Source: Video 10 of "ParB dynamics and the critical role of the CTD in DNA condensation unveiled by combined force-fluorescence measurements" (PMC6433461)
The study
The authors combine lateral magnetic tweezers with TIRF fluorescence microscopy to watch purified Bacillus subtilis ParB, a DNA-binding protein of the chromosome partition system, on single DNA molecules while controlling the pulling force. They ask how the free C-terminal domain (CTD) of ParB affects DNA binding and DNA condensation (shortening) by the full-length protein.

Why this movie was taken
It is a cell-free test of ParB together with excess CTD at very low force. One DNA molecule of about 24 kbp, lacking the specific parS site, is anchored to the coverslip at one end and to a 1 µm magnetic bead at the other. Green (false colour) is ParB labelled with Alexa Fluor 488, 250 nM; the CTD, 2.5 µM, is unlabelled, and the DNA carries no dye of its own. Buffer contains magnesium. The caption describes an absence of magnetic force; the matching figure gives forces down to 0.07 pN. When the force changes in this file is not stated. Single panel, 5x accelerated; the printed clock runs 0:0 to 0:49, apparently min:s. No scale bar.

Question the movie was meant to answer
With excess CTD present, what happens to the ParB signal on the DNA and to the length of the molecule at very low force?

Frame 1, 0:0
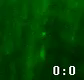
ParB helps organise the bacterial chromosome around parS. Known from other work, its central domain recognises parS, while its CTD forms dimers and also binds DNA without sequence preference through a lysine-rich surface. Dimers coating DNA can contact one another, bridging distant segments and condensing the molecule when tension is low enough. Here the DNA lacks parS, so only nonspecific binding can act. Tenfold excess free CTD could cover the DNA and displace ParB, or cap ParB's interfaces by forming mixed dimers and so block bridging while ParB stays bound. Falling ParB signal would favour the first, and persistent signal on extended DNA the second. Tension matters too: bare 24 kbp DNA, about 8 µm in contour, recoils entropically as force falls, so shortening alone does not prove bridging.

At the start, labelled ParB is concentrated in a small compact focus and a brighter, elongated patch roughly in line with it, with no continuous ParB-coated strand resolved between them. They may mark parts of one tether, perhaps near its anchor and bead, but the undyed DNA cannot confirm this. The uneven haze probably includes free or surface-bound ParB and could hide sparse binding. One frame therefore cannot establish the DNA's length or whether it is condensed.

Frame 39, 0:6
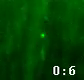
ParB is not holding a stable, coated strand here, but its compact focus keeps returning to nearly the same place. It flashes for a fraction of a second at a time, at 0:0, twice around 0:1 to 0:2, brilliantly at 0:3 to 0:4, and again at 0:5 and 0:6, always within about its own width of where it began. Freely drifting ParB clusters should not come back so faithfully, so this supports a tethered end that moves in and out of the thin TIRF layer; ParB binding briefly at one spot is less likely. Weaker spots recur farther along the same line, and one well off it lasts less than a second, probably ParB touching the glass.

The elongated ParB patch stays in place but loses about 40% of its signal, mostly around 0:2 to 0:3, and remains dimmer, leaving a brighter spot on the focus side and a fainter tail behind it. The haze barely changes, so the loss is local. Displacement by CTD could do this, as could bleaching or movement away from the surface. Nothing yet shows ParB gathering the DNA into one condensed focus, but the unseen DNA's length remains unknown.

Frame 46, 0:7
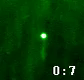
The bright ParB-associated focus keeps leaving and re-entering view at almost the same place. It vanishes, returns, brightens, fades, then becomes brighter than before, all within about one clock second. Having many ParB molecules repeatedly unbind and rebind so quickly at one spot on DNA without parS seems unlikely. More probably, one tethered object carrying or scattering signal, such as the bead or a ParB cluster on slack DNA, is bobbing through the thin TIRF layer.

The elongated ParB patch persists even when the focus disappears, so the flicker is local. It is slightly brighter now and reaches faintly toward the focus, hinting at ParB on connecting DNA, though glare could contribute. Their spacing has not visibly shortened, and a brighter focus alone does not show condensation. Persistent patch signal argues against complete displacement by CTD only if this patch is on the DNA.

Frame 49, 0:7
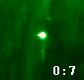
The bright object at one end of the presumed tether now stays in the TIRF layer instead of blinking out. Over a fraction of a clock second it brightens and broadens steadily, growing a pointed flare to one side. Because this flare lies across the line of the ParB patch, it is unlikely to be DNA being drawn in. More likely a bead near the surface is scattering more evanescent light, with saturation exaggerating its size; ParB stuck to the bead could add to this. The surrounding haze rises too, which fits stray light better than local ParB recruitment.

The ParB patch remains, now as a thin streak that runs more continuously up to the focus. That strengthens the idea of ParB on connecting DNA, although glare still contributes near the focus. Its far end has not moved toward the focus, so there is no visible shortening. If this is the tether, some ParB stays bound despite excess CTD, without condensing the DNA so far; whether the force is already low enough for condensation is unknown.

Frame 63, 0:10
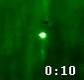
The presumed tether is holding steady: over a little more than two seconds, ParB signal persists along the streak and the DNA shows no clear sign of shortening. The streak's far end stays the same distance from the bright focus, and the slightly brighter patch partway along it only flickers. If the streak is ParB on DNA, loss and rebinding are roughly balanced despite tenfold CTD, and any bridging is too weak to pull the ends together so far.

The focus dims and narrows, recovers, then ends a little smaller than before, which argues against ParB steadily accumulating there and fits a scattering bead whose height varies slightly. A small dark patch with a faint rim sits farther out along the same line. It is probably the body of the bead blocking the haze, with the bright focus being light scattered toward the anchor side; if so, the DNA's end lies somewhere beyond the focus, which is then a poor length marker. The focus's sideways position barely shifts, whereas a bead on a very slack tether should wander widely. Probably either some tension remains or this object is held at the surface; in both cases, lack of shortening is not yet a fair test of condensation.

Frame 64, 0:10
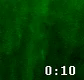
The bright object at the tether's presumed bead end has left the TIRF layer again, going from saturated to almost nothing from one frame to the next, in about 0.2 s. Loss of ParB by CTD competition should thin the signal gradually along the DNA, so a bead moving off the surface, or sideways out of view, fits better. This corrects my suggestion that the object might be held at the surface: it is mobile, at least in height.

The short ParB patch farther along stays in the same place, still visible though faint, as expected if it lies near the surface anchor. In lateral magnetic tweezers, DNA usually tilts up toward the bead, so only the part nearest the anchor is lit (PMC5831119). The link between patch and focus fades along with the focus, so it was either mostly glare, as I cautioned, or ParB-bound DNA lifted out of the thin layer with the bead.

No new compact focus forms beside the patch, so there is no evidence of condensation. With the bead end unseen, however, the DNA's length cannot be judged.

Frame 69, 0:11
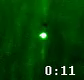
The DNA has not collapsed, though it may be starting to shorten slightly. The bright object, probably light from the bead, returns to the TIRF layer, drops out once more, then comes back and ends bright and flared, all within about one clock second. Each time it reappears at nearly the same distance from the ParB patch, shifting mostly across the tether's line. These repeated returns fit bobbing in height and weaken my alternative that it had moved sideways out of view. The dark patch beyond it, probably the bead's body, has become clearer and sits a little closer to the anchor than before, a shift near the limit of what can be judged.

The ParB patch stays in place throughout, including while the object is gone, so it is not just glare. If it lies on the DNA, some ParB remains bound despite excess CTD, though a surface-stuck cluster would look similar.

Faint spots flicker beyond the object on roughly the same line, even when it is absent. Those flanking the dark patch probably outline the bead rather than mark ParB on DNA extending further.

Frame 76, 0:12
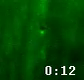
The bead is probably edging toward the anchor, the first hint that the tether is shortening. Its dark body, now distinct against the haze, lies closer to the anchor than at 0:10, and the gap between it and the bright focus has narrowed. The focus itself stays bright for most of this interval, then shrinks to a weak spot within about two frames. That is too abrupt for gradual ParB displacement by CTD and again fits changing light from a bead that is moving in height. The weak spot hugs the bead's anchor side, a little farther from the ParB patch than the saturated focus was, so it is probably residual bead scatter rather than DNA lengthening.

The ParB patch stays in place, flickering and looking slightly broader, and outlasts the bright focus once more. If it is on DNA, some ParB still resists tenfold CTD without visible bridging. Single spots beside the patch and well off the line last about one frame, probably free ParB briefly touching the surface.

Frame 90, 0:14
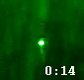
The tether is now clearly shortening. The bead's dark body and its bright focus move toward the ParB patch together, in shifts around 0:13 and by 0:14. The focus ends roughly 30 to 40% closer to the patch's far end, beyond its earlier jitter, and the patch itself barely moves, as expected of anchored DNA. The dark body can be picked out when the focus dims between the shifts, so this is probably the same bead throughout.

Falling tension is the simplest explanation: DNA recoils entropically as force drops, probably because the pull on the bead is being reduced. ParB bridging could add to this, but the patch neither compacts nor brightens clearly. The focus's final brightening probably reflects the bead's return to the TIRF layer, so it is not evidence of ParB gathering there.

ParB briefly forms a thin line between patch and focus at 0:13, while the focus is small and glare is weak. That supports ParB remaining on the DNA despite excess CTD. Whether the shortening persists will matter.

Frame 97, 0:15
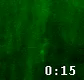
The shortening persists, as expected if tension on the DNA is still falling. The bead never returns to its old distance. Over roughly the first half of this interval its bright focus moves slightly closer to the anchored ParB patch, a small step near the size of its jitter. It also blinks between bright and dim, then fades until it cannot be made out, which fits a bead on loosening DNA swinging out of the TIRF layer.

With the glare gone, the ParB patch resolves into two spots: a brighter one at its near end that holds its position throughout, and a fainter one at its far end. Beyond these, weaker signal bends away to one side. Because this outer signal borders the bead's dark body, it is probably light from the bead's rim, although ParB on a slack DNA loop could look the same. ParB bridging should draw signal into one brighter cluster at the anchor, but the patch keeps its two dim parts, favouring entropic recoil. Their persistence suggests some ParB still binds there despite excess CTD.

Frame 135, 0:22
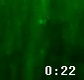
The tether stays short until about 0:20, then lengthens sharply, so its shortening was reversible. The bead is closest to the anchored ParB patch around 0:17 to 0:18. From 0:20 it moves outward frame by frame, faint but traceable, and within about two seconds its focus is roughly three times as far from the patch's old far end. Its outer rim is then about as far out as at the opening.

The anchor changes too. As the bead starts outward at 0:20, the tail of the ParB patch on the side away from the bead goes dark within two or three frames and does not return, while the near spot loses roughly half its signal but stays put. A stretch of ParB-coated DNA pulled off the glass would explain this, and the remaining spot may now be the working anchor; ParB unbinding or bleaching there is also possible.

A restored pull is the simplest cause of the lengthening. It could be magnetic, but fluid flow alone can also stretch a 24 kbp tether carrying a 1 µm bead (PMC5831119), and the caption describes no magnetic force. No ParB bridges strong enough to hold the DNA together had formed, which strengthens entropic recoil as the cause of the shortening, although release of a weak or surface-held segment could have helped.

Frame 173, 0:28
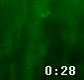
The DNA appears to keep extending, but slowly and with little further gain at the end. The bead moves outward in small increments and ends roughly 20% farther from the persistent ParB spot at the anchor. It gains almost nothing from 0:27 to 0:28. This makes a detached bead less likely: even about 0.1 pN should pull a free 1 µm bead micrometres per second, although a bead dragging on the surface could creep. A slowly rising pull, magnetic or from fluid drift, is the simplest explanation, since DNA resists more as it straightens. Weak ParB bridges giving way could contribute, but no abrupt steps are resolved.

The bead's bright focus and its companion spot travel together and at times form a partial ring, so both are probably light from one bead's rim. The ParB spot near the anchor remains, faint and flickering, while the patch's lost tail stays dark. Single frames show little ParB between spot and bead, but when frames are averaged a faint line joins them. It suggests sparse ParB on extended DNA despite CTD, though glare along the tether's axis could mimic it.

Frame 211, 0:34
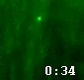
The DNA reaches its greatest length in this interval and then begins to recoil. The bead fades by 0:30 and cannot be made out at 0:31 and 0:32. It returns at 0:33 slightly farther from the ParB spot at the presumed anchor than at 0:28. A detached bead would have been carried off, and one dragging on the surface should stay visible, so a tethered bead bobbing through the TIRF layer fits better.

From 0:33 to 0:34 the bead then moves inward over about ten frames, losing some 15 to 20% of its distance from the anchor and ending as a compact focus. Because the drift is progressive, falling tension explains it better than jitter, although height changes also alter the bead's pattern. The companion has blended in, which suits scatter from different parts of the bead better than a separate ParB cluster.

The anchor-side ParB spot flickers but stays in place. At 0:34 ParB briefly shows as a faint streak reaching from it a short way toward the bead, so some probably remains on the DNA despite CTD. No growing cluster appears, so there is still no sign of bridging.

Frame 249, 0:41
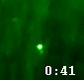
The tension on the DNA is probably being released again, and the tether recoils much further. The bead approaches the ParB spot at the anchor almost steadily from 0:34 to 0:41, cutting their separation by roughly 80 to 85% while that spot stays put. It also strays sideways and dims midway, as expected of a bead on slackening DNA.

ParB shows as a faint, broken streak running from the anchor spot toward the bead around 0:36, while the bead is still well away, so this is unlikely to be bead scatter and suggests that some ParB remains bound despite excess CTD. A bent line joins the two at 0:38, though its outer part could be light from the bead. The brilliant focus at 0:41 is more likely bead scatter than sudden ParB gathering. The tail lost from the anchor patch does not reappear even though the DNA is slack, so tension alone had not hidden it.

This short end point does not prove bridging: a relaxed, bare 24 kbp coil would typically span only about 1 µm of its 8 µm contour. Continued wandering or ready re-extension would favour a free coil; a stably held, compact tether would favour condensation.

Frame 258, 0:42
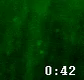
The tether stays short, but its bead end keeps moving, as a slack, uncondensed DNA coil would allow. The bead's focus first closes on the anchored ParB spot, nearly merging with it, then slips to one side and flares again just before 0:42. Meanwhile the anchor-side spot holds its place. The brilliant focus at 0:41 loses more than half its light from one frame to the next, far too fast for a ParB cluster to dissolve, which supports bead scatter over ParB gathering.

By the end, a faint spot lies roughly one and a half times as far from the anchor as the focus did at 0:41. If this is the bead end, the DNA can still loosen or extend, arguing against firm ParB bridges. One dim frame could instead show ParB on a DNA loop, or a brief fluctuation. Limited wobble of a bead on a partly condensed tether also remains possible. ParB at the anchor persists weakly despite excess CTD, although its attachment to DNA rather than the surface is unproven.

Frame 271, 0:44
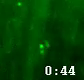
The DNA is behaving as a slack, flexible coil under little or no directional pull. Its moving end, probably the bead, wanders around the anchored ParB spot: it nearly vanishes by 0:43, reappears on a different side, swings sideways to slightly behind the anchor at 0:44, then returns in front. It never strays much farther than at 0:42, so that greater separation was a fluctuation rather than the start of re-extension. Such freedom argues against rigid ParB bridging, although a looser, partly condensed tether could still wobble within this range.

At the end, two foci light up beside the anchor spot, which brightens with them. This sudden joint brightening fits the bead re-entering the TIRF layer and scattering light better than new ParB binding, but ParB clusters on DNA loops remain possible. The anchor-side spot lasts throughout, as expected if some ParB withstands excess CTD, or is stuck to the surface. A separate focus appearing far away has no visible link to this tether.

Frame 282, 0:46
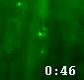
The DNA is lengthening again, so the second collapse was also reversible, at least in part. The bead end, probably the same object although it is very faint midway, moves away from the anchored ParB spot to about three times its 0:44 separation. Most of this gain comes by 0:45, and the distance then roughly levels off. Movement in the earlier pulling direction, beyond the range of its recent wandering, points to a restored pull, magnetic or from fluid drift, rather than a fluctuation.

ParB bridges strong enough to hold the coil shut would have resisted or released in steps; force opens ParB-condensed DNA through many small steps (PMC4333373). None are resolved, which favours a slack, uncondensed coil, though weak bridges could have given way unseen.

By 0:46 the bead end shines as several foci that moved outward together, while the anchor spot has dimmed back to a weak, fixed signal. This supports bead scatter behind the joint brightening at 0:44. No ParB strand is resolved along the lengthened DNA, so ParB retention between the ends remains unproven. The distant focus stays put, probably ParB stuck to the surface.

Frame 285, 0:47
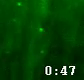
The DNA keeps extending. The bead end's several foci drift outward, fade into a faint, ring-like cluster and then give way to one compact focus, all within about half a second. That focus lies roughly 30% farther from the anchored ParB spot than the brightest focus did at 0:46. Part of this apparent gain comes from brightness shifting among the foci, but they also creep outward before the jump, so real further extension is probable.

ParB clusters on DNA would be unlikely to rearrange and merge this fast without the tether shortening. The ring matches the outline of a bead, and a bead changing height, and with it its scattering pattern, explains this better and strengthens the earlier reading.

The anchor-side ParB spot holds its place, weak but steady, as expected if some ParB survives excess CTD, or is stuck to the surface. No ParB strand is resolved between the ends and nothing draws them back together, so bridging strong enough to condense the DNA remains unsupported.

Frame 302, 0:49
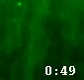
The DNA extends once more, and then the tether breaks free, most probably at its surface anchor. Late in 0:47 the bead end moves to roughly a third farther from the anchored ParB spot, again with a companion focus, so the second recoil was readily reversible. As it stretches, ParB shows as a faint streak running part of the way from the anchor toward the bead, which suggests that some stays on extended DNA despite excess CTD.

In the next frame the streak and the anchor spot are both gone, while the bead is still visible a long step farther out; one frame later the bead has left view too, and neither end returns by 0:49. That order, anchor first and bead carried off along the pulling direction, is what release at the glass would produce, and it weakens my alternative that the anchor spot was ParB stuck to the surface. Bleaching or unbinding of spot and streak at that same moment would be a coincidence. The distant focus and the haze persist, so lost illumination or focus is unlikely.

The movie therefore ends without evidence of stable bridging: the DNA shortened reversibly, probably by entropic recoil, with at least some ParB apparently bound.

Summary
ParB binds DNA nonspecifically, and its dimers can bridge distant segments, but condensation must win against tension. Excess CTD could displace ParB or cap its bridging interfaces. From 0:0 to 0:10 the presumed tether kept its length: a ParB patch near the probable anchor persisted but lost about 40% of its signal, while the bead's light flashed in and out of the TIRF layer. The bead's dark body then began edging inward, and from 0:13 to 0:18 the DNA clearly shortened. At 0:20 it began to re-extend; at that moment the tail of the ParB patch vanished for good, leaving one anchor-side spot. The bead crept outward to a maximum by about 0:33. From then to 0:41 it recoiled by roughly 80 to 85%. It wandered around the anchor until 0:44 and moved out again from 0:45. Late in 0:47 the anchor spot vanished first and the bead left a frame later, probably because the tether broke free at the glass. Changing pull on the bead, magnetic or from fluid drift, is the simplest cause of the length changes; no force record accompanies the movie.

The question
The movie answers only partly. Some ParB probably stays on the DNA despite tenfold CTD: brief streaks run from the anchor toward the bead at 0:13, 0:34, 0:36 and late 0:47, and the anchor-side spot lasts to 0:47, then disappears with the tether. Coverage looks sparse, so partial displacement remains possible. The DNA does shorten strongly at low tension, but its end keeps moving (0:41 to 0:44) and it re-extends from 0:20 and again from 0:45. That fits entropic recoil without stable condensation. In the same paper's movie of ParB alone, the bead is instead drawn in once and then sits almost motionless beside the anchor, although the forces may differ. CTD capping of ParB's bridges would explain the difference, and earlier work found that even CTD unable to bind DNA blocks condensation (PMC5731820). Undyed DNA, an inferred bead and unknown forces prevent a clear answer.

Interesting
ParB signal outlasts everything else near the anchor (0:0 to 0:47), after dimming in two stages. This could be slowly exchanging ParB, or simply DNA held closest to the surface, where TIRF excitation is strongest; in such tethers the DNA tilts up out of view toward the bead (PMC5831119). I am fairly sure it persists, but unsure why. Bleaching that spot and timing its recovery, with dyed DNA and varied CTD, would separate exchange from geometry.

The tail of the ParB patch vanishes within two or three frames at 0:20, just as the DNA starts to lengthen, and stays dark even when the DNA is slack again. A stretch of ParB-coated DNA may have been pulled off the glass, or its ParB lost at once. My confidence that the two events are linked is moderate, and in the cause low. Dyed DNA would show whether that segment moved.

The DNA lengthens in two phases: a jump from 0:20 to 0:22, then a slow creep. The creep could mean weak ParB bridges releasing, but a rising pull or a dragging bead is as likely. My confidence in bridges is low. Repeating at a logged, constant force with bare DNA, ParB alone and ParB plus CTD would test it.

